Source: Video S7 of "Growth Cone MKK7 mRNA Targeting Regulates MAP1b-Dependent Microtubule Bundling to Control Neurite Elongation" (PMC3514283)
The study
The authors use N1E-115 mouse neuroblastoma cells, which grow neurites when differentiated, to ask where the mRNA for the signalling kinase MKK7 is found and translated, and what this does in neurite outgrowth.

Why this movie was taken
It is a control for photobleaching experiments that use PalX2-Dendra2, a membrane-targeted fluorescent protein, as a sensor of local translation. Here nothing is bleached. Live growth cones of transfected cells are shown in three panels: left, reporter with no added 3′-UTR (PalX2-Dendra/-); middle, reporter followed by MKK7 3′-UTR1; right, reporter followed by MKK7 3′-UTR2. Contrast is inverted, so darker means more reporter fluorescence. The printed clock runs from 00:00 to 00:29; the caption gives the timescale in minutes, so 31 frames are about 1 min apart (interval not stated). Scale bar 12 µm.

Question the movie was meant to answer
How is each reporter distributed in the growth cone and nearby neurite without bleaching, and does that distribution change over time?

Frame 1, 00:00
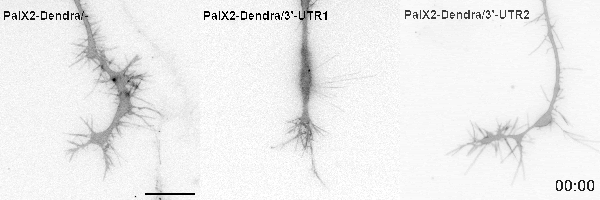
Each panel shows the end of a neurite from a differentiating neuroblastoma cell. In such neurites, a microtubule-filled shaft carries cargo to a growth cone, where actin bundles push out filopodia that probe the substrate and help steer growth. The cell makes the Dendra2 reporter from a transfected mRNA, and palmitoylation should anchor the protein to membrane, slowing its spread from where it is made. A 3′-UTR can direct where an mRNA travels and is translated, so the two MKK7 UTRs are compared with no added UTR; MKK7 itself activates JNK, a regulator of neurite microtubules. With no bleaching, this movie tests whether the standing pool of reporter stays stable by itself.

At the start, all three growth cones look intact and exploratory, and the reporter already fills shaft, growth cone and fine filopodia. The no-UTR neurite bears filopodia at its tip and along a broad region behind it. The UTR1 neurite is swollen behind its splayed tip, and its stronger signal there may partly reflect thickness; the compact spot inside is probably a vesicle or membrane cluster. The UTR2 neurite bends into a filopodia-rich tip. One frame cannot separate local synthesis from delivery out of the soma, and brightness between cells also depends on expression level.

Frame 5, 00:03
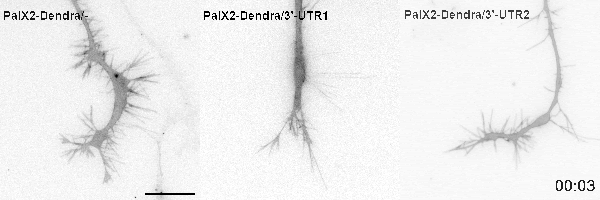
All three growth cones are rebuilding their actin protrusions within minutes, while the reporter pool they carry stays broadly the same. The UTR1 cone changes most: two long, thin processes already reach beyond its spray of short filopodia at 00:00, and they thicken and branch while the spray between them thins. The outward one also lengthens by about 3 µm within two minutes and is then kept. Probably these two adhered and were stabilised while other filopodia retracted; N1E-115 filopodia on plain substrates are known to extend, sweep and retract (PMC3012734). The swelling behind the tip moves about 1.3 µm back toward the soma, so the neck ahead of it lengthens, and the neck's thinnest part thickens. The shaft also shifts sideways while its long lateral filopodia largely stay in place, as if anchored to the substrate.

The no-UTR neurite's dense, folded protrusions open into straight filopodia, and the dense patches in the UTR2 tip even out. Those patches were therefore probably overlapping or ruffled membrane, not stable reporter deposits. At the UTR2 bend, a small gap opens within the first minute between the shaft and strands beside it. UTR1 signal still concentrates in the swelling. The compact spot there appears at changing positions, consistent with a mobile vesicle, but I cannot follow it continuously.

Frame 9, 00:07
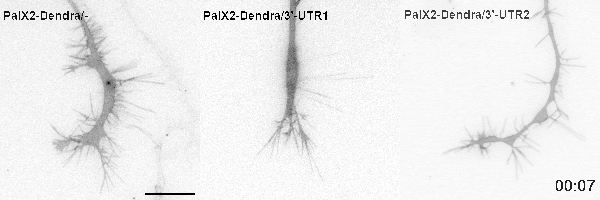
The neurites are probably under tension, with their shafts shifting between adhesion sites while the actin at the tips keeps turning over. The no-UTR shaft moves steadily toward the inside of its bend and its curve flattens, while long filopodia on the outer side still span the ground it vacates, as expected if their ends are anchored. The UTR2 neurite also cuts its corner: the small gap at the bend persists between the shaft and strands that stay behind, probably adherent membrane, and is widest, about 2 µm, near 00:06. Actomyosin contraction is a likely source of tension, but these frames do not show it directly.

The UTR1 shaft drifts farther sideways as its longest lateral filopodia hold their outer ends, supporting anchoring. Its two dominant processes now sit within a broader fan, so their earlier stabilisation was only partial.

A compact spot in the no-UTR shaft persists and shifts slightly tipward, so it is probably a vesicle or membrane cluster and needs no MKK7 UTR. Otherwise the reporter pattern holds, with UTR1 signal still concentrated in the swelling.

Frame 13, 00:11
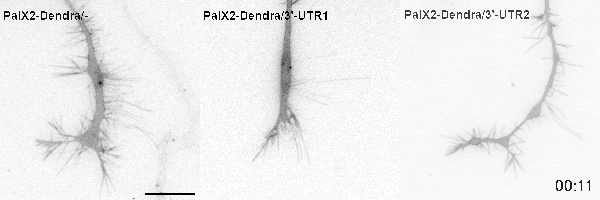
The neurites keep straightening under probable tension while their tips reorganise separately, and the reporter follows the changing shape without obvious new build-up at any tip. The no-UTR shaft moves further inward and thins as its curve flattens, with outer filopodia still spanning the vacated ground. Its tip sends one process outward by roughly 4 µm, ending in a paddle-like, probably lamellipodial expansion. The compact spot moves inward with the shaft but makes no sustained progress along it, so the earlier tipward shift need not mean transport; it may be a tethered membrane cluster.

The UTR1 fan gathers into a stout outward bundle and a sparser spray. Its swelling slims a little and the neck thickens slightly again, so some cytoplasm and membrane may be moving forward, although the strongest signal stays behind the tip.

The UTR2 gap closes within about two minutes, probably as its strands are drawn back into the shaft. Its tip briefly compacts and then re-extends, with little net advance.

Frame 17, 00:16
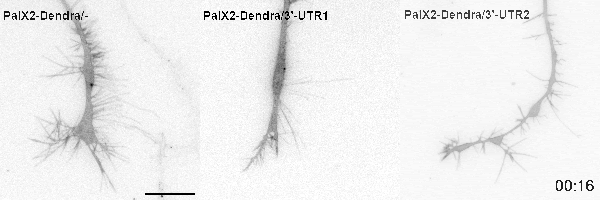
The UTR1 neurite is advancing and turning the back of its growth cone into shaft. The stout side branch at the cone's base thins into separate filopodia, the fan's origin moves forward, and the leading bundle gains about 3 µm. In other growth cones, such consolidation involves microtubule bundling and less lateral actin protrusion, neither labelled here. The swelling stays in place but tightens into a spindle, with a narrower neck just below it, so the neck is not steadily filling as I had suggested. The strongest reporter signal stays in the swelling, as expected if thickness contributes. The compact spot steps slightly back, then forward, with little net progress.

The longest UTR1 lateral filopodium now pulls its outer end in by roughly 4 µm, so its anchorage was temporary. The no-UTR paddle breaks up into filopodia while the shaft keeps straightening. The UTR2 leading filopodia gain a little early, then hold, while the small swollen body behind them moves about 3 µm tipward. No tip shows sustained reporter build-up.

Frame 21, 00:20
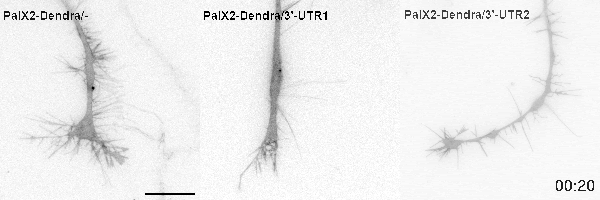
All three tips are replacing protrusions without pulling reporter into a new accumulation. In the no-UTR cone, the long leading process thins into beads, then withdraws to a faint strand while a broad fan with finger-like ends opens beside it. Actin assembly has probably shifted to the neighbouring margin as the old process collapsed.

The UTR1 cone keeps advancing: its leading bundle sheds side filopodia and becomes one slender process, reaching about 4 µm further. Clear rounded areas at its base could be vacuoles or gaps between looping protrusions. The swelling now shifts about 1.4 µm tipward, slimming at its rear as the neck ahead fills out, so cytoplasm and membrane are probably moving forward with the advancing cone. Its reporter contrast with the neck softens from about 1.7-fold to 1.4-fold, again favouring thickness over a fixed deposit.

The UTR2 neurite loses its filopodia-bearing side branch by 00:17 and its swellings flatten, probably as membrane is reabsorbed into the shaft. Its tip spreads into a star of filopodia that reaches 2–3 µm further, most of it by 00:17, with its body following by about 1.5 µm.

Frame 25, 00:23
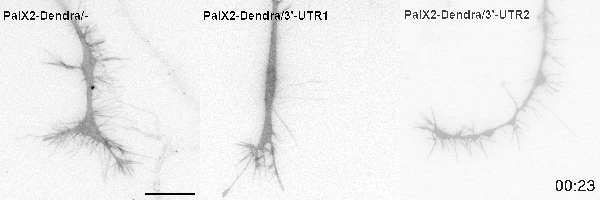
The UTR2 growth cone keeps advancing and now turns. Its star-shaped body flattens into a filopodia-bearing segment continuous with the shaft, while the tip pushes forward and inward, gaining roughly 3–4 µm. The neurite's sharp bend relaxes into a smoother arc, again suggesting tension. Its signal falls by about a tenth in both shaft and tip, probably through slight defocus, so this is not a redistribution.

The UTR1 cone widens its search. Its leading process gains about 4 µm, a second process lengthens beside it, and new filopodia splay from the base. The clear areas there merge into an arch between these processes, so they were more likely gaps than vacuoles. The compact spot creeps tipward, fades and is lost by 00:23, through dispersal or leaving focus; a second spot appears on the swelling's opposite edge at 00:22 while the first is still visible. The long lateral filopodium withdraws further.

The no-UTR shaft raises a side branch from a small filopodial cluster, probably through local actin assembly, while its tip resolves into two diverging arms. Its compact spot stays put. No tip gathers reporter, even the advancing ones, so outgrowth alone does not produce visible accumulation here.

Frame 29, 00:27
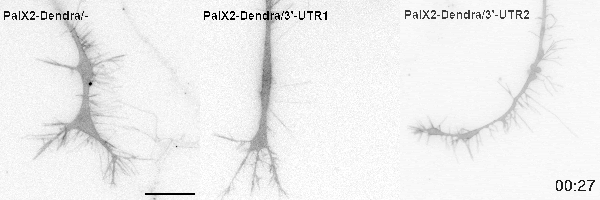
The growth cones are consolidating their central bodies and rebuilding the protrusions around them. In the UTR1 cone, the arch between the two processes disappears by 00:25, leaving a continuous, triangular palm. It sends several branching processes forward and a thin one sideways that lengthens by about 5 µm. Probably membrane and cytoplasm filled the gap while actin assembly spread over more of the margin. The swelling slims further, yet still holds the strongest signal. The second compact spot stays at the swelling's edge and dims to a small nub by 00:27; it lies on the opposite side from the first and overlapped with it in time, so it is a separate structure, perhaps a membrane cluster or filopodium base.

The no-UTR cone narrows one arm into a stalk ending in filopodia, while its side branch persists. Its compact spot stays beside the shaft and shifts about 1 µm somaward in the last minute. The UTR2 tip gains only about 1.5 µm as the bend keeps smoothing, and a shaft swelling moves backward and rounds up, probably through membrane or cytoplasm redistribution. No tip builds up reporter.

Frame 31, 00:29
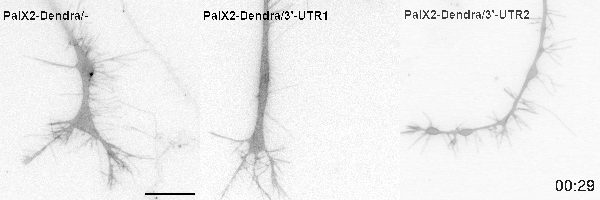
The reporter still gathers at no tip as the cones reshape, so over 29 minutes its unbleached pool mainly follows neurite shape in all three cells. This does not exclude local synthesis, since steady replacement could look the same.

The UTR2 shaft pulls straight on either side of its bend, turning the smooth arc into a corner beside a filopodial cluster. That probably marks an adhesion resisting tension, so the smoothing I described was not one-way. Its distal swellings sharpen into spindles joined by thin shaft, and the rounded one re-elongates, while the tip gains about 2 µm.

The no-UTR cone extends its inward arm by about 2 µm, ending in a small paddle, while filopodia lengthen on both sides of the shaft, one by roughly 6 µm. Its compact spot moves about 2 µm somaward while the nearby swelling stays put, so it is at least intermittently mobile.

The UTR1 cone narrows its palm slightly and replaces side filopodia; its shaft still carries the strongest signal.

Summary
A differentiating neuroblastoma cell extends a neurite whose growth cone probes the substrate with actin-based filopodia. Membrane-anchored Dendra2 fills the shaft, cone and filopodia, so it also reports neurite shape.

From 00:00 to 00:16 the no-UTR shaft moved about 7 µm toward the inside of its bend and straightened while filopodia spanned the vacated ground, suggesting tension against adhesions. Its cone replaced a leading process with a fan by 00:20, then formed two arms. The UTR1 cone reorganised its fan by 00:07 and narrowed it into a leading bundle by 00:16. It then advanced, opened an arch between processes at 00:23 and filled it into a palm by 00:25, while the swelling behind it slimmed and, after 00:16, shifted tipward. The UTR2 tip gained little until about 00:11, reached about 4 µm further by 00:20, then kept advancing and turned. Its bend smoothed, then sharpened into a corner at a filopodial cluster by 00:29. Actin turnover, adhesion and tension probably drove these changes, but none was labelled.

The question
The movie answers this clearly in qualitative terms for these three neurites, but only partly for the constructs. Without bleaching, all three reporters occupy the shaft, growth cone and filopodia from 00:00 to 00:29, and no tip shows sustained build-up, even during advance (UTR1 at 00:11–00:23, UTR2 from about 00:11). Shaft brightness falls modestly, by about 10–20%, which thinning, imaging bleaching and, for UTR2 near 00:23, slight defocus could explain. Local contrast changes mostly follow shape. UTR1 signal stays strongest in the shaft behind the tip, but its contrast with the neck softens as the swelling slims, so thickness probably contributes.

With one cell per construct, unknown expression levels and no volume marker, UTR effects cannot be separated from cell differences. A roughly steady pool also cannot exclude local synthesis balanced by loss or spread. In the companion bleaching movie (Video S8, other cells), signal returns clearly in the UTR1 and UTR2 growth cones within 30 min but only faintly in the no-UTR one, a difference that the standing pool here does not reveal.

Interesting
1. Filopodia may act as temporary guy-lines. No-UTR filopodia span ground vacated by the moving shaft (00:00–00:16), and the UTR2 bend sharpens at a filopodial cluster (00:29). Moderately confident. Label paxillin, cut single filopodia by laser, or inhibit myosin II; the shaft should recoil or stop straightening.

2. Shaft swellings change shape and position: UTR1's slims from about 4.3 to 2.9 µm and shifts about 2 µm tipward after 00:16, and UTR2's become separate spindles by 00:29. They could be moving cytoplasm, membrane reserves or tension-induced beading. The changes are clear, the cause uncertain. Image a cytosolic volume marker with membrane and microtubule labels while changing tension.

3. The no-UTR compact spot persists, with little net movement along the shaft for most of the movie, then shifts about 3 µm somaward between 00:26 and 00:29. It could be an endosome or lysosome that is tethered and occasionally transported, or a membrane cluster. Identity is a guess. Co-label Rab5, Rab7 and LAMP1, and track it faster with and without dynein inhibition.

